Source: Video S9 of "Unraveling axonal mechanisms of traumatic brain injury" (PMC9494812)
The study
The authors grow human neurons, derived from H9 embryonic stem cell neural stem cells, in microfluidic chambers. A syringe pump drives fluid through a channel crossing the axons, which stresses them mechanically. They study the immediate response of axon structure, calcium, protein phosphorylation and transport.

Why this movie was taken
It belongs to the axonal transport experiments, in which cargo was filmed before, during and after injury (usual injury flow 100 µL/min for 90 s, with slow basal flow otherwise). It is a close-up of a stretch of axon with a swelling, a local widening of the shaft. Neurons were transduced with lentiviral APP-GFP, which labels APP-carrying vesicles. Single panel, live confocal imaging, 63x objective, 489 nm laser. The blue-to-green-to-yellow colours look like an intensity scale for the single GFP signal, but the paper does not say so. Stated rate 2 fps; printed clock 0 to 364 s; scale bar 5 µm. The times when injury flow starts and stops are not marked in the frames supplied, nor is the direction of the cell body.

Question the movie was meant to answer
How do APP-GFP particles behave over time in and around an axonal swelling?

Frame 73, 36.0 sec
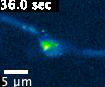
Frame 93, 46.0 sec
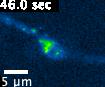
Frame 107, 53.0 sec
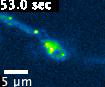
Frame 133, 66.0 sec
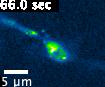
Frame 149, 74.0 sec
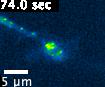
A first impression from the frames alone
The axon's displacement lasts about as long as the standard 90 s injury pulse, so the movie may contain its own hidden flow marker. Seen: the far shaft starts to swing sideways at about 30-36 s. The swelling tilts with it, stays displaced from about 55 s, then recoils abruptly at about 121-126 s while the entrance shaft hardly moves. From background: the usual injury flow lasts 90 s. Inference: onset to recoil is roughly 90 s, so injury flow may have run from about 30 to 121 s, although the notes treat its timing as unknown. If so, the swelling, already present at 0 s, predates this pulse. Carriers paused before, during and after it, and the clearest fast passages and far-shaft exits came only afterwards. The match could be chance, and onset is gradual while recoil is sharp.

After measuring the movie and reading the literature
Axon motion dates the injury flow pulse
In this one movie of a swollen human axon, the sideways bend, the snap back and a roughly ten-second blur fall close to where the paper's standard protocol puts the start, stop and brief reversal of flow, so the swelling was probably there before this pulse and the cargo passage shown in the paper was probably filmed nearly three minutes after it ended.

When fluid is pulled across an axon, the axon should bow downstream and come back when the pull ends. The first reader proposed that this movie shows such a response and so reveals when the pump ran. There is no pump log or no-flow control, so the cause cannot be tested directly; and of five other movies opened, none repeats the sharp return. What follows concerns one axon.

The motion is real. The far shaft wanders slightly, then swings sideways by 3-4 µm, starting at 31 s by the best fit and 26-36 s across methods. The swelling tilts from about 18° to over 40°, stays mostly tilted, and turns back by about 20° at 122-126 s while the entrance shaft stays still. This is the largest rotation in the movie, but not the largest shift of the swelling's centre, and it begins together with a loss of focus. The far shaft does not recoil, and the entrance did shift at 53-75 s.

A further event had been missed. From 122 to about 133 s the axon is blurred, then refocuses and tilts part way back. The Methods offer a reason: after 90 s the pump is 'immediately reversed for 10 s', and the schedule puts injury at 30-120 s. Flow speed takes about 70 s to build up, which would explain a gradual start and abrupt stop. I put this reading at about 80%; a focus adjustment near 122 s is the main rival.

Axon motion is not shown to be a general clock. In the two movies with a usable clock, bending starts after 30 s in both, but S7 keeps moving outward to about 135 s, and neither snaps back.

The useful consequence is narrow. The swelling, about twice the shaft's width, is visible before 30 s. Fig. 7C comes from this movie at 287-306.5 s, some 165-185 s after the scheduled stop. The text cites it for transport 'within AS forming during injury'. For this single example the wording does not fit; the pooled tracking is untouched, and Fig. 2B already shows a pre-existing swelling.

Whether carriers exit only after injury cannot be told: the far shaft is blurred during flow, and 0 of 30 baseline frames is too short a sample.

The timing largely follows from the paper's own protocol. Nearest outside work, on fluid-induced varicosities, does not address it. This is a modest caption-level correction, not new biology.

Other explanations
1. Focus or stage adjustment near 122 s, about 12%. For: focus changes abruptly at about 211-214, 242-244 and 272 s; the 122-133 s interval is blurred, and area and signal drop with the rotation. Against: a pure stage shift would move everything, yet the entrance row stays at 30.5-31 px at 120-124 s while the swelling rotates about 20°; the later focus steps give no comparable rotation. Part of the apparent rotation may still be defocus.

2. Chance coincidence of spontaneous bending with the schedule, about 5%. For: slow wander of about 2.5 px before 30 s, and unscheduled angle steps at 70 and 81 s. Against: the largest angle step lies 2-4 s from nominal stop and the transient lasts about 10 s.

3. Flow at other times (non-standard programme or shifted clock), about 3%. For: stage times for this movie are not printed; companion axons move later. Against: Figs 2A and 7I use 30-120 s, and Fig. 7C uses this movie's clock.

4. Separate claim that exits occur only after injury: cannot tell. Far-shaft median signal is 27 or less from 54 to 200 s, against 85-86 at 0-30 s and after 270 s. Bright far-shaft frames: 0 of 30 before flow, 2 of 70 at 200-270 s, 25 of 94 after 270 s. A by-eye 5-6 passages in 94 s predicts about 1.7 in 30 s, so none would happen about one time in five.

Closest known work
Nearest: PMC9494812 (source, opened by passages and figures). Same device, schedule, bending and passage. What is left as new is only that this example's swelling is already present before 30 s and that its illustrated passage falls after 120 s, a point about one exemplar.
PMC7886671 (review of fluid puffing, opened by passages): fluid stress makes varicosities within 5 s, with slow partial recovery (>20 min for half); varicosities also exist in normal CNS. It reports no gross process movement in puffing, and mentions deflection in other systems. Differs: no APP passage, no use of axon motion to time flow.
PMC8785443 and PMC9406316: only search openings read, not opened; mechanically induced swellings, not this timing question.
Six searches found nothing using axon deflection as a flow clock; they cover only openly licensed titles and abstracts, so absence is weak evidence.

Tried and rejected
General snap-back at pump stop: rejected, 0 of 5 other movies. Exits only after injury: not testable. Step detection on area, centroid and total signal: gave many events tied to focus, including centroid steps at 216, 337 and 351 s larger than the one at 126 s; only the angle step at 124 s stands out. Hinge fits on angle, x and y: inconsistent (17.5-27 s). Bright far-shaft frames at 54-121 s (50 of 67): discarded, the swelling's tail enters the box. S5 timing: clock and caption disagree. S4 neighbour jump at 120-122 s: possible tracker error, not counted. The angle dip near 70-80 s is unexplained. No pump log, uncropped field or no-flow control could be checked; the five-movie limit was reached, so S1-S3, S6, S10 and S12 were not opened.

